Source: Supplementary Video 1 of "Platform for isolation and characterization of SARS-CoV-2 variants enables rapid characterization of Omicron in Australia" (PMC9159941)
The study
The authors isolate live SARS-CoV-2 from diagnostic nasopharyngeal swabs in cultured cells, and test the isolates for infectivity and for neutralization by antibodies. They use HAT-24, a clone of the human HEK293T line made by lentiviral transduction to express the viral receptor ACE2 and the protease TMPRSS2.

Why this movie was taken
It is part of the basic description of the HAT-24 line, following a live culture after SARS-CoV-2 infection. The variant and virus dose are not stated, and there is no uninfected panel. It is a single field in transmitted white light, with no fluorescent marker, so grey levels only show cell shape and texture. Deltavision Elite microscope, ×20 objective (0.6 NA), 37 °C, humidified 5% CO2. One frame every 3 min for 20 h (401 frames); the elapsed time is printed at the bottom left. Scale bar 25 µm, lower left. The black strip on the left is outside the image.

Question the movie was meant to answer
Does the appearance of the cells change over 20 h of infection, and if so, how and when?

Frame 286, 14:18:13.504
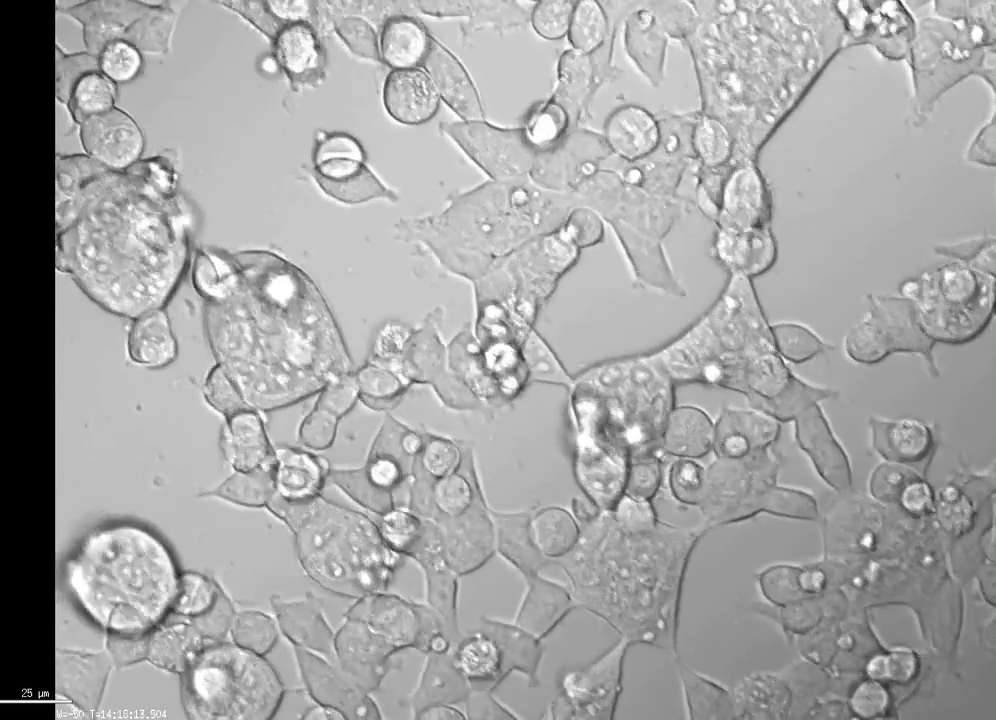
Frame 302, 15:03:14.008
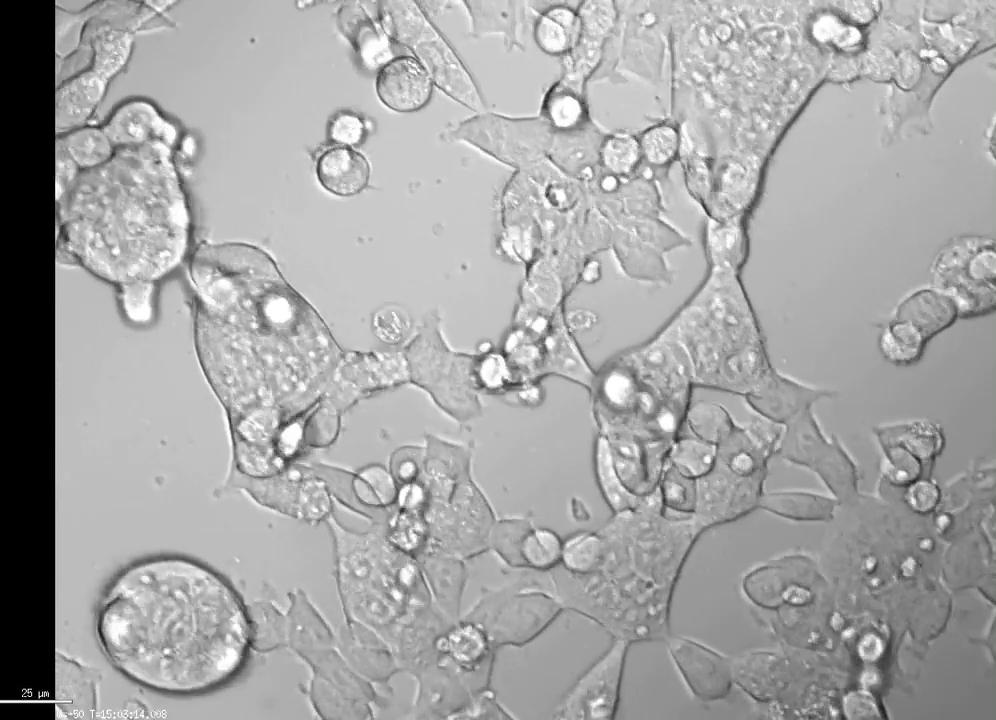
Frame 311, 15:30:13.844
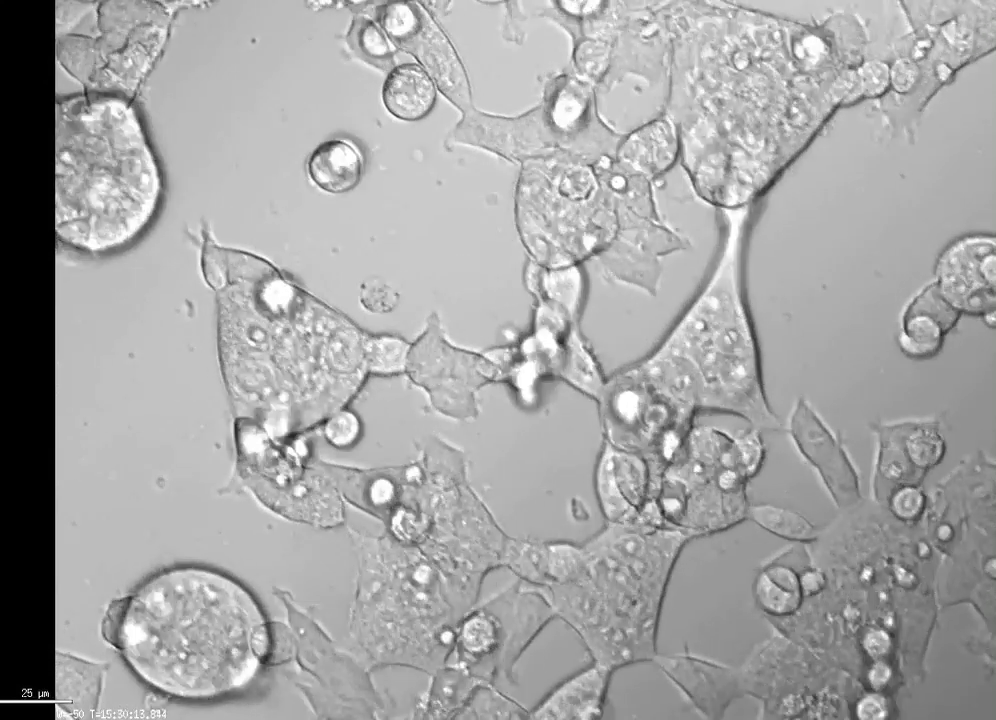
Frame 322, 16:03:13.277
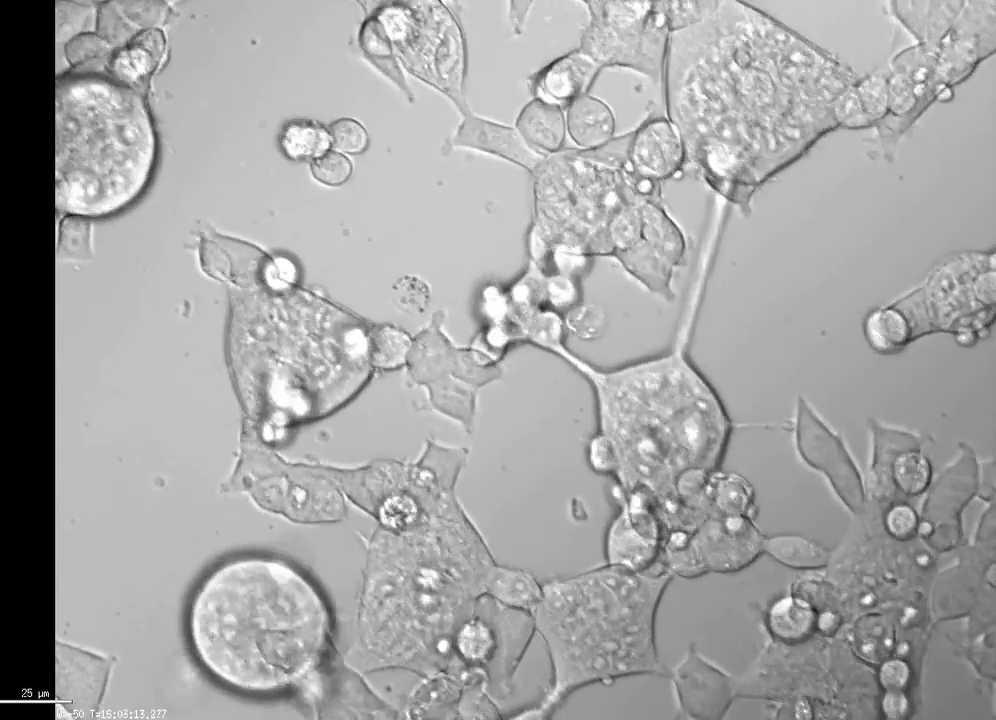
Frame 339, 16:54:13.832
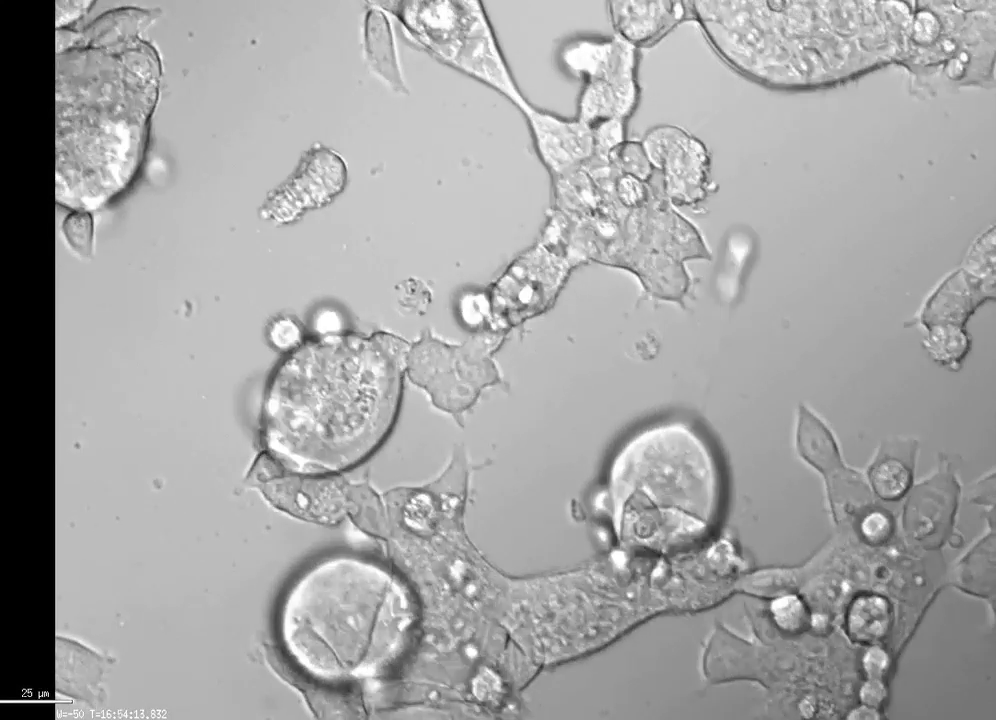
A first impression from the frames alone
A rounded syncytium travels more than its own diameter toward the body it later fuses with. Frames: after the merger at 15:03 the sphere moves steadily inward from the left edge until it overlaps the granular band by 16:54. A small stub or arm is visible on its leading, lower side in several panels. The right-hand syncytium and the oval left of centre also end up against the same growing body. Knowledge: contractile cells linked by tethers can pull on one another. Inference: contraction may not only open gaps but reel surviving partners together, so each merger could make the next more likely. That would make syncytium growth mechanically self-reinforcing, beyond simple chance contact.

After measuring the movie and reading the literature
A giant fused cell lurches before merging
In one SARS-CoV-2-infected culture, one rounded giant cell slid about 1.3 times its own width to a neighbouring fused sheet in a creep, a half-hour lurch and a slow ride before merging with it, but what moved it is unproven, and five long strands nearby snapped instead of drawing cells together.

The pulling explanation did not pass its one available test during the creep. The sphere's frame-to-frame motion was uncorrelated with the sheet's (r=0.03 and 0.09; two granules within the sheet gave 0.91), and coupling after docking was weak (r=0.50, p=0.037; 0.40, p=0.086, uncorrected). Inhibitors and cut links cannot be tried here.

The movement itself is real, in one sphere of one field. By 15 h the culture is a shrinking network of fused sheets, rounded syncytia and strands. The sphere at lower left had sat almost still for hours (2.8 µm/h). At frames 299-301 it absorbed a small neighbour. It then moved right by 177 px, about 62 µm or 1.3 diameters, and fused abruptly with the granular sheet at 17:00-17:06. Debris moved 0 to 5 px, apart from one badly matched speck at 11 px. The sphere crept at 14 µm/h, lurched at 74 µm/h for about 27 min from frame 319, then slowed to 26 µm/h; its rear edge, read separately and corrected for jitter, shows the same steps.

What moved it? The sheet did not come to it. Near-side granules moved away and far-side ones moved back, so the sheet was shortening. Flat cells bridged the gap. During the lurch the halo thickened and a flat cell came into view beneath the sphere, while the sheet did not speed up. Afterwards sphere and sheet travelled at similar speeds. Pulling through these cells is my leading but unproven reading (about 45%); a flat cell crawling beneath is close behind (35%), and rolling is possible. The 'stub' is a flat cell and an out-of-focus blob, not a demonstrated cable.

The wider claim, that links reel partners together, is not borne out by strands here: 5 of 5 elongated links I listed broke and none closed the gap. The longest went from about 10 to 94 µm. One link was clearly loaded: the upper-left body edged 19 px toward its partner, then sprang back 34 px in one frame when it failed, and the pair stayed apart. All 5 late fusions listed followed short or broad contact. Self-reinforcing growth remains untested.

The paper names spherical syncytia and CPE timing but not this motion; Figs 1, 2, 4, 5 and Supplementary Fig. 1 give stills or curves. HIV syncytia that move and drag a cell are the nearest opened case in a limited search. Sendai data in which inhibiting contractility increased fusion would complicate the proposed inhibitor test.

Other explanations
1. A flat cell crawling beneath the sphere, or spreading of an adhesive contact. For: the cell appears under the sphere during the lurch, when the sheet itself does not speed up (granules 1.3 and 1.0 px/frame before, 1.2 and 0.7 during), and creep is uncoupled from the sheet. Against: does not by itself explain shared travel after 328. About 35%; can coexist with pulling.
2. Rolling or own motility. Internal texture changes between 318 and 323 allow it; not separable without a label. About 15%.
3. Medium flow pushing a loose sphere. Against: flow elsewhere has both signs and a tether remnant drifts downwards. Not fully excluded, as adherent debris is less flow-sensitive. About 5%.
4. Stage drift, splice or tracking error. Rejected; below 1%.
Links: 5 of 5 elongated links listed broke and 0 of 5 closed the gap: upper-left body to oval (308-309); right body to top syncytium, about 10 µm at frame 306 to 94 µm at 336, broken by about 338 (hand-read ends); right body to central cluster (about 326-328) and to a spindle cell (about 324-326); fused band to right sheet (348-354). 5 of 5 late fusions listed followed short or broad contact: sphere with neighbour, sphere with sheet, right body, bottom body, oval. Counts by eye, not exhaustive, not blinded.

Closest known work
Nearest: PMC4690882 (opened, passages), HIV-1 T-cell syncytia. Same: syncytia move, and one dragged an uninfected cell and dropped it; large round ones in 2D are called immobile fast-growing 'fusion sinks'. Differs: other virus and cell, small amoeboid syncytia in gel, dragging without fusion. Left as new: a timed creep-lurch-ride of one large rounded SARS-CoV-2 syncytium to the body it fuses with.
PMC8384103 (opened, passages): live recording of spike syncytia that form, grow steadily and rupture. Differs: no displacement or pulling in passages read.
PMC7554939 (opened, passages): osteoclast fusion review; actin linkages between partners before fusion, and force thought to aid adhesion. Differs: physiological fusion, short-range structures.
PMC4438666 (opened, passages): Sendai virus; blebbistatin or ROCK inhibition increases fusion, so an inhibitor test would mix transport with fusion.
PMC10507024 (abstract only): synapse-like contacts promote spike fusion.

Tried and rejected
Against my reading: no sphere-sheet coupling in creep and only weak coupling after docking; the sheet does not accelerate during the lurch; sheet granules recede from the sphere, so the sheet did not come to it; blob direction and motion do not match; 0 of 5 strands closed; one debris speck gave 11 px (poor match). Discarded methods: first circle tracker (replaced); median block shift, contaminated by cells; frame differences show no exact duplicates but are no strong splice test; low-match template recoil, replaced by an edge profile. Acceleration caused by the small merger (2.8 to 14.4 µm/h) is n=1 and unproven.

